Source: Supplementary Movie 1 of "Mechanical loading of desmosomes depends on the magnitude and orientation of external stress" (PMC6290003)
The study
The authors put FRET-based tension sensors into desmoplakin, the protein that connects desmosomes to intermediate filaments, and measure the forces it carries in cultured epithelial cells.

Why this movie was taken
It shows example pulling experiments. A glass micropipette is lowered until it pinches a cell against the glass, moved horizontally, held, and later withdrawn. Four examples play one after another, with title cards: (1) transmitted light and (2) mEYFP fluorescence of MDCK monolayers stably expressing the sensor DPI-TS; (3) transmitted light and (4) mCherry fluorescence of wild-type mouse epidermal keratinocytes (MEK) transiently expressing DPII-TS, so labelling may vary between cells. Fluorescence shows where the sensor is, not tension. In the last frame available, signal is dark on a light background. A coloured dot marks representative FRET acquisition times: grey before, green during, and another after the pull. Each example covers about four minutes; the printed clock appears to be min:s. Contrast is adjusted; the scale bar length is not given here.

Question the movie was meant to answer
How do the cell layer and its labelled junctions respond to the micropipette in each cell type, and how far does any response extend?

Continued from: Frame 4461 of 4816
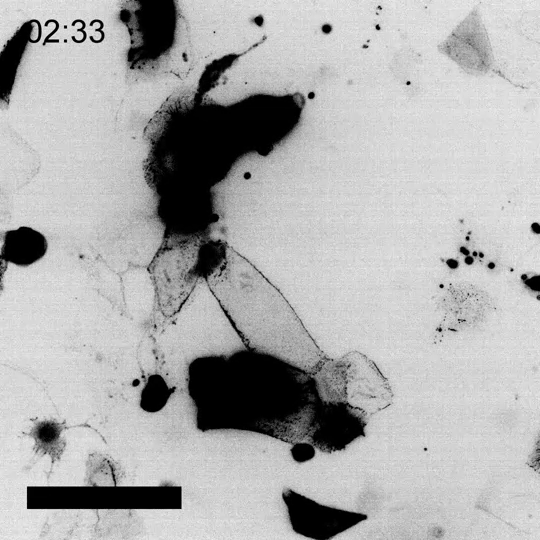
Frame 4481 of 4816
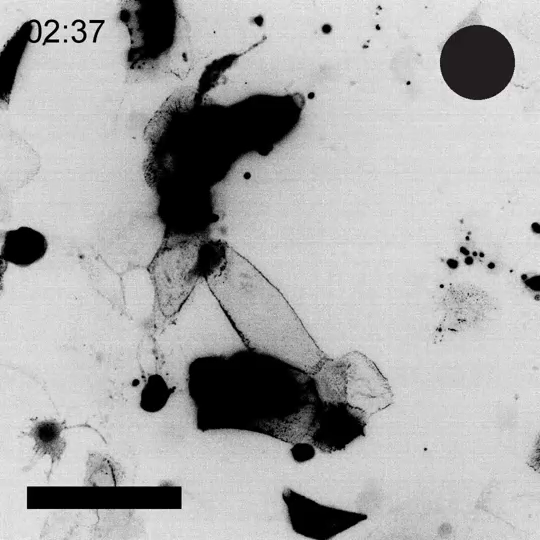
The keratinocytes do not visibly change over these four seconds: the long cell's gently bent border, its heavily beaded opposite side and the neighbours at its ends all hold position, and DPII-TS stays in a continuous beaded line.

What is new is the third acquisition dot, which appears by 02:35 and should mark the post-pull measurement. It comes about two minutes after the pipette left, when most of the border's slow return is over. The shallow bend that remains is therefore residual deformation without external load, probably held by a rearranged cortex and keratin network or by adhesions to the glass.

The FRET reading therefore samples cells that are almost mechanically quiet but not quite back to their original shape. Desmoplakin could have unloaded, since a bent border need not be a tense one, or could still carry some tension trapped by the altered shape; sensor location cannot tell these apart.

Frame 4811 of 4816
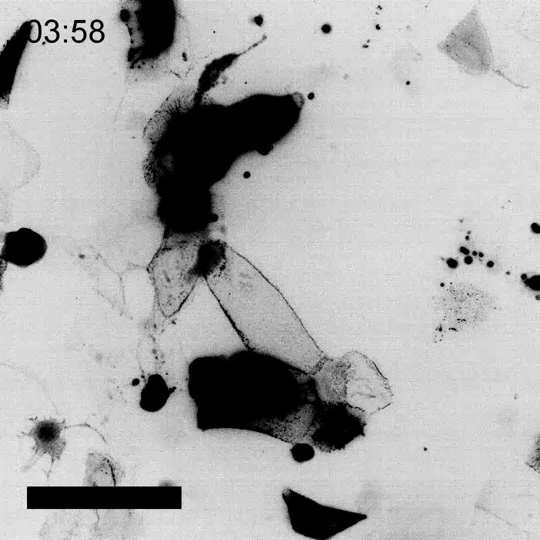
The keratinocytes have almost stopped moving: from 02:37 to 03:58 the long cell's border changes by less than a twentieth of its peak displacement, and its heavily beaded opposite side and end contacts keep their positions. The slow viscoelastic recovery has effectively run its course, leaving a shallow bend much smaller than the one under load. That remainder is probably held by adhesions to the glass and a rearranged cortex and keratin network. DPII-TS remains in a continuous beaded line, so the labelled plaques do not disperse or pull apart late, although the unlabelled partner's side stays invisible.

Across the examples, MDCK strain spreads over about four to five cell rows, while visible keratinocyte strain fades within about one large cell. In both cell types, labelled borders recover in a small fast step followed by slow relaxation, and neither returns completely. The creased keratinocyte nuclear region is the exception, with little recovery after its first recoil. The difference in reach should be read cautiously, because the pipette moved two to four times farther in MDCK. In both, traceable labelled contacts survive; whether desmoplakin carried the load needs the FRET readings.

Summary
Epithelial cells share load through adherens junctions linked to actin, desmosomes linked to keratin, and adhesions to the glass. Before the pull, MDCK cells carry DPI-TS along finely beaded borders, consistent with desmosome rows. Between 00:12 and 00:23, cells behind the pipette stretch into wedges while those ahead are squashed. The deformation is held to 00:55, springs back partly within about two seconds, then relaxes slowly, mostly by 02:09, with a small slip near 01:44. This recovery suggests elastic recoil followed by viscous relaxation in the cytoskeleton and at the substrate. A crowded edge remains at 03:59, and leading cells still creep. In the separate transmitted-light pull, a small gap opens among the pinched cells at release.

The flatter keratinocytes deform mainly near the pinch. In transmitted light, a nuclear region is creased by 00:37 and remains so at 04:00, and a probable bleb forms beside the border ahead and later disappears. In the DPII-TS example, one long cell's border bows by 00:22; after the pipette leaves at 00:36–00:38 it recovers slowly, leaving only a shallow bend by 02:33. Traceable labelled borders remain continuous in both cell types, but their shape does not report desmoplakin tension.

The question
The movie answers this partly. MDCK deformation spreads over about four to five cell rows, then largely recovers, with traceable contacts staying single and keeping their neighbours (frames 1411, 1661, 1671, 2251 and 2401). Visible keratinocyte deformation fades within about one large cell (frames 2611, 3191 and 3611 in transmitted light; 3821, 4201 and 4811 in DPII-TS), and the labelled border recovers between half and about three quarters or more of its displacement, depending on the reference. Keratinocyte attachment is less certain because that border faces an unlabelled neighbour. The contrast in reach rests on single examples, and the pipette moved two to four times farther in MDCK; cell size and labelling also differ. Force could extend beyond visible movement, so desmoplakin loading requires the FRET data.

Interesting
1. Labelled borders in both cell types recover in a fast step and a slow step, the slow one about half over within roughly 30 to 45 seconds. Different networks could dominate each step: confident about the timing, unsure of the cause. Measure recoil after inhibiting myosin, removing keratin or varying hold time, using matched pulls.

2. A keratinocyte's nuclear region stays creased for about three minutes after release, although the labelled border in the other example recovers. Keratin and actin may hold the nuclear envelope folded, or the cell may be injured. The persistence is clear, but nuclear involvement is only probable. Image lamin, keratin and a membrane-damage dye during pulls, with and without keratin.

3. The long keratinocyte has much heavier DPII-TS beading on one side, although both sides border largely blank areas. Desmosome density may differ by neighbour or contact age, although a weakly expressing neighbour could contribute sensor. The asymmetry is clear; its meaning is uncertain. Stain endogenous desmoplakin and desmogleins, and compare mosaics of differently tagged cells. Repeated pulls on each side could test whether heavier beading resists bending.

